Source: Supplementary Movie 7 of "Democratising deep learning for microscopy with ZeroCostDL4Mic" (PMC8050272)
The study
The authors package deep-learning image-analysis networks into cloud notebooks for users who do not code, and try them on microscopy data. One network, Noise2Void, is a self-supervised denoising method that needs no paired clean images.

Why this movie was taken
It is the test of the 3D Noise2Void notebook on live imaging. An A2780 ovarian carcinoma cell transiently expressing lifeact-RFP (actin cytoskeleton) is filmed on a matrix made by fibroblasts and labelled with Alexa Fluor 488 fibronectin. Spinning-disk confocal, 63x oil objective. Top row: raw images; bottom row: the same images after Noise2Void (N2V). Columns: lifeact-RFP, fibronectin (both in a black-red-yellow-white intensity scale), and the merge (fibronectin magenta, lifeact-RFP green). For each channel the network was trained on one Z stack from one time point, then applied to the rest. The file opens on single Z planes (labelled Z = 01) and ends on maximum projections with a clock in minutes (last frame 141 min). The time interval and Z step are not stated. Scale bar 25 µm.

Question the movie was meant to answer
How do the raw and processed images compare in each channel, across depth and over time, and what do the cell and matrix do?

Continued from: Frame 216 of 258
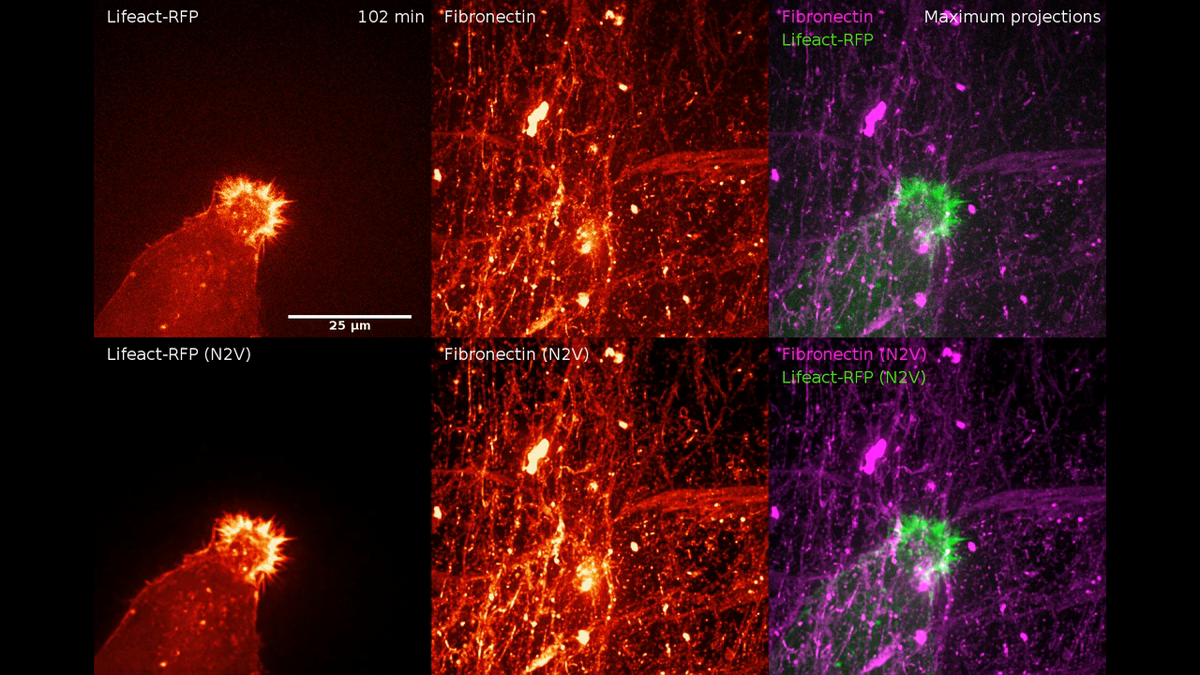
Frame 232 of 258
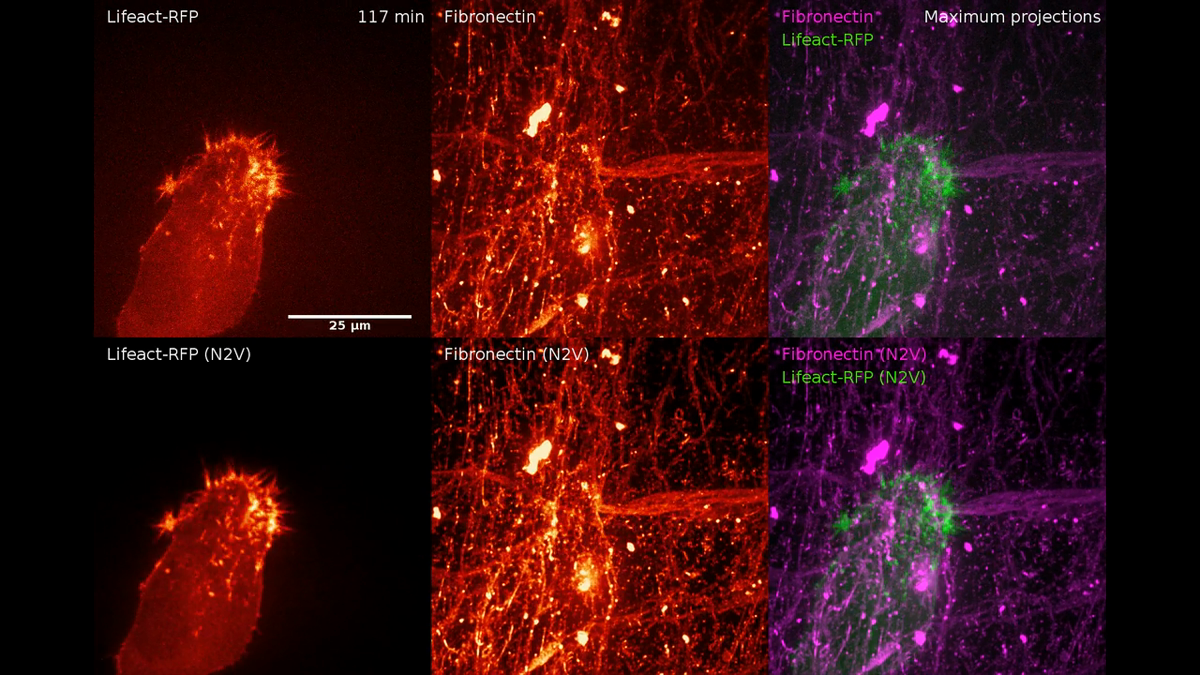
The cell rebuilds its front again and now appears to haul on a matrix cable. From 105 to 108 min the ring opens into a crescent. At 111 min the crescent splits into two spiked lobes, which have merged into a wider, dimmer front by 114 min. Against fixed fibronectin clumps the tip gains roughly 8 µm in 15 min while the outer flank moves inward and the body narrows, as contraction would do. By 117 min short actin rods and foci fill the front, perhaps adhesion-linked bundles or dorsal spikes, and a separate spiked tuft probes from the outer flank.

The thick fibronectin bundle beside the front was gently arched. It straightens, mostly after 111 min, and its near end converges under the bright actin foci, a few micrometres closer. Integrin-coupled traction is the likeliest cause, since distant clumps hold still. The fibronectin patch under the former ring stays behind, so it is not being carried along.

Isolated lifeact dots come and go at different places, suggesting detector noise that Noise2Void preserves.

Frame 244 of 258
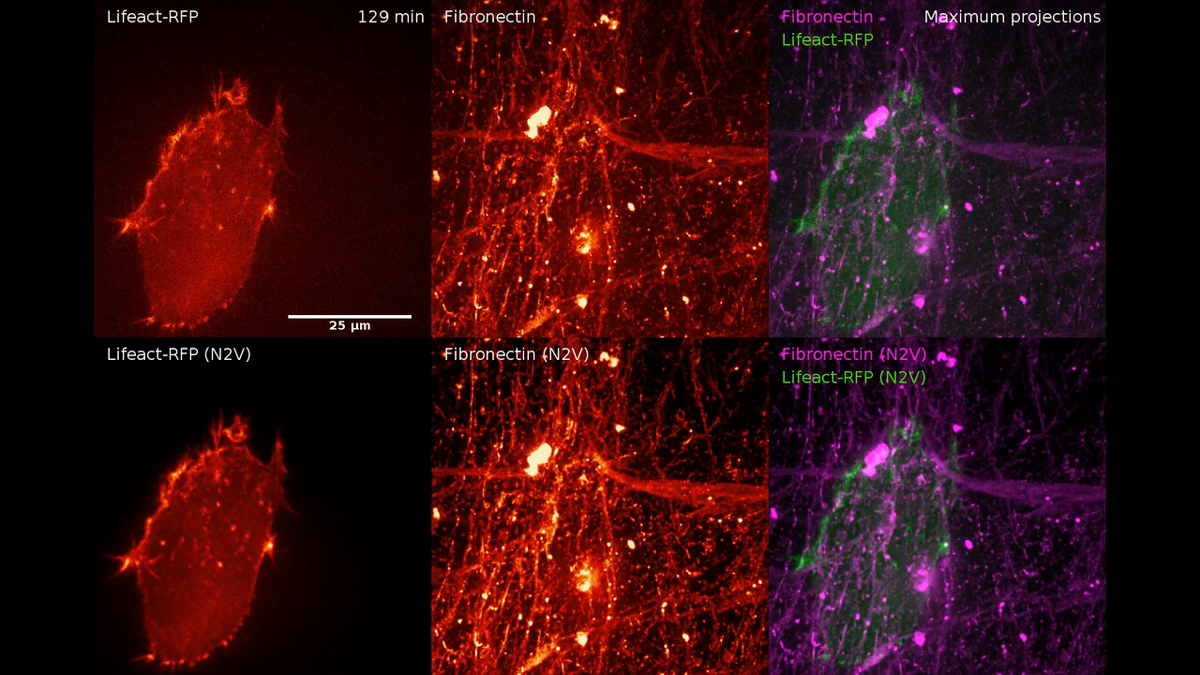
The cell gives up its dense actin front and advances as a broad oval, carrying the fibronectin cable with it. The bright cap disperses by 120 min, so its actin bundles are probably disassembled or redistributed. The tip still gains about 10 µm in 12 min. By 126 min the front splits into a spiked tip and a corner prong. At 129 min a small actin loop crowns the tip, perhaps a ruffle, with a smooth concave edge beside it. Spiked foci brighten on both flanks, probably new adhesion-linked protrusions. The trailing edge enters the field, rounded and lined with actin puncta that could be adhesions or retraction-fibre bases.

The cable's near end moves about 9 µm forward and now lies at that concave edge. The cable bends there while its far part and most distant clumps barely move, making this the clearest matrix deformation so far. Integrin-coupled dragging is likely, though the advancing cell could also push it. The straightening I described earlier was therefore only a passing stage.

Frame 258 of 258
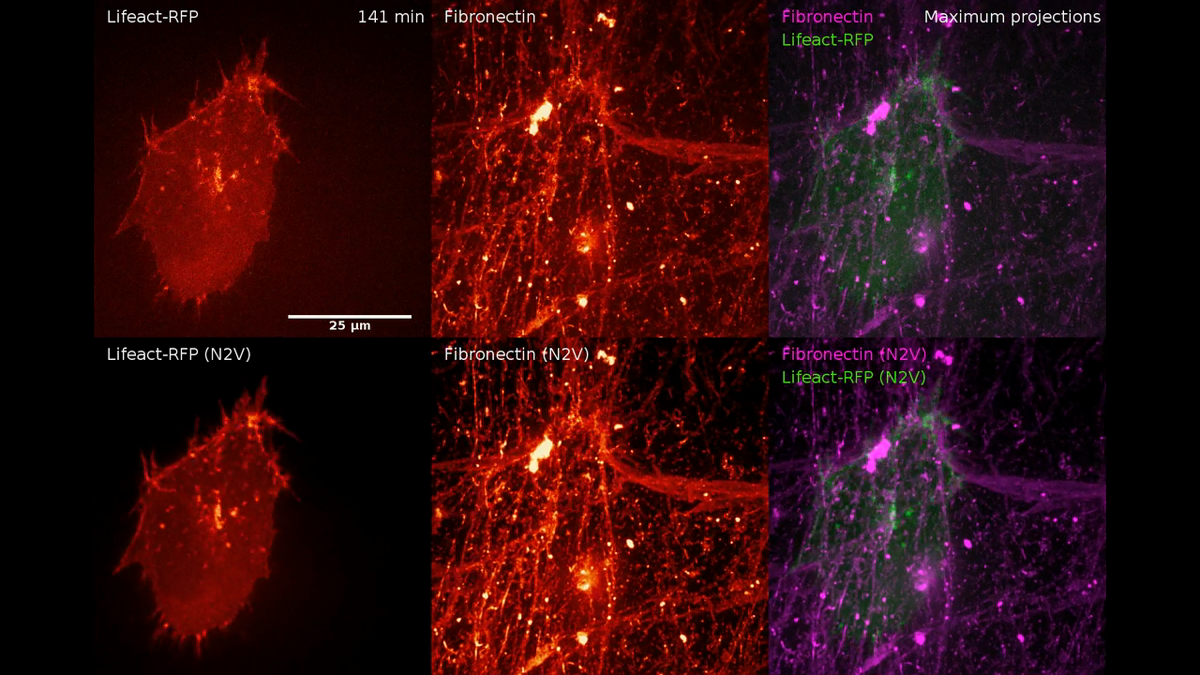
The cell re-concentrates its protrusion at one corner and ends the movie as a pointed front, pulling the matrix with it. At 132 min spikes line the slanted leading edge; by 135 min they gather into an actin tuft, replacing the loop. A patch on the nearer flank brightens, then fades as another flares farther forward at 138 min, as short-lived protrusions would. Against fixed fibronectin clumps, the tip gains about 7 µm in 12 min and the rear follows by about 5 µm; the far flank becomes concave between two points, probably adhesions.

Fibres on both sides of the front now slant up toward it, the cable's end turns forward, and strands within 8–24 µm move inward by about 0.6–0.7 µm while distant clumps stay put. Pulling from both sides favours integrin traction over my pushing alternative.

At 141 min an actin cluster about 5 µm long appears over a fibronectin strand in projection. An adhesion or invasive structure, dorsal ruffle or vesicle-associated actin are all possible. It is visible in the raw data, so Noise2Void clarified it rather than creating it.

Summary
The ovarian carcinoma cell moves by rebuilding actin-rich protrusions while its body contracts and follows, probably gripping fibronectin through integrins; neither adhesions nor myosin are labelled. Z planes 01–13 pass from the polarised cell into layered fibroblast matrix.

From 0 to 6 min the spiked cap advances and long flank processes retract. A competing front grows from 9 to 24 min, then weakens by 39 min as the original front wins. An actin ring forms around a lifeact-poor pocket, and the whole cell translocates by 45 min. Apparent setbacks at 48–51, about 66 and 102 min are field recentring. The front becomes a wedge by 63 min, then turns and rounds up by 75 min. A concentrated cap is in view again at 102 min, disperses by 120 min, and the front ends pointed at 141 min.

Most distant fibronectin stays still. Near the front it is pulled in episodes: a clump crossed by the front loosens (30–45 min), strands converge (66–84 min) and partly recoil (84–99 min), and a cable is carried forward (117–129 min). From 54 to 63 min the front advances with almost no matrix movement. Local traction is the likeliest cause.

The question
The movie answers this partly. Noise2Void reduces background grain, through depth (frames 1–99) and time (frames 114–258), while keeping spikes, fibres and cell outlines. The flank process, barely detectable in the raw plane at Z = 01, is clear in raw data by Z = 05 (frame 35), supporting real recovery. The 141 min actin cluster is also visible in raw data. The processed background is also darker on average even in single planes, so display scaling or an intensity change, not only denoising, contributes to the contrast. Out-of-focus haze remains in deep planes, and uneven brightness across the field is not corrected. Isolated dots become enlarged spots (frame 213), and one raw only at Z = 01 is copied into Z = 02 (frame 8), so a processed feature needs checking against the raw data. Without a clean reference, fidelity and resolution are unmeasured.

Cell migration and local matrix deformation are clear, but their mechanism is not. Fibronectin at 39 min repeats 36 min (frame 153), and at 48 min it still shows the previous field (frame 162), so overlays from 39 to about 51 min are unreliable. Lifeact changes across recentring are affected by the darker field edge.

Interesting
First, strands around the front converge by about 1 µm or more while a fibre compacts (66–75 min), then the matrix moves back by about 0.8 µm as the cap departs (84–99 min); later, a cable's end is carried forward about 9 µm (117–129 min). This looks like partly reversible traction, like the fibre stretch and recoil seen in synthetic matrices (PMC6414652). I am confident of deformation, less of its cause. Fibre tracking with α5β1 blockade, myosin inhibition or laser cutting would test it.

Second, a lifeact-poor pocket recurs within an actin ring near the front (0, 18–48 and 75 min). At 0 min it is emptiest in the first planes and closes below, so a cup open on the upper surface fits as well as a vacuole or fold; identity is uncertain. Membrane and nuclear labels, fluid-phase dextran and full Z stacks would distinguish them.

Third, the tip gains about 10 µm from 117 to 129 min although the dense cap disperses, while body lifeact is steady to 120 min. Protrusion may not need concentrated actin there, but maximum projection or lifeact expression could mislead; confidence is moderate. Correlating tip speed with actin density in many cells, using another actin reporter and Arp2/3 or formin inhibition, would test it.

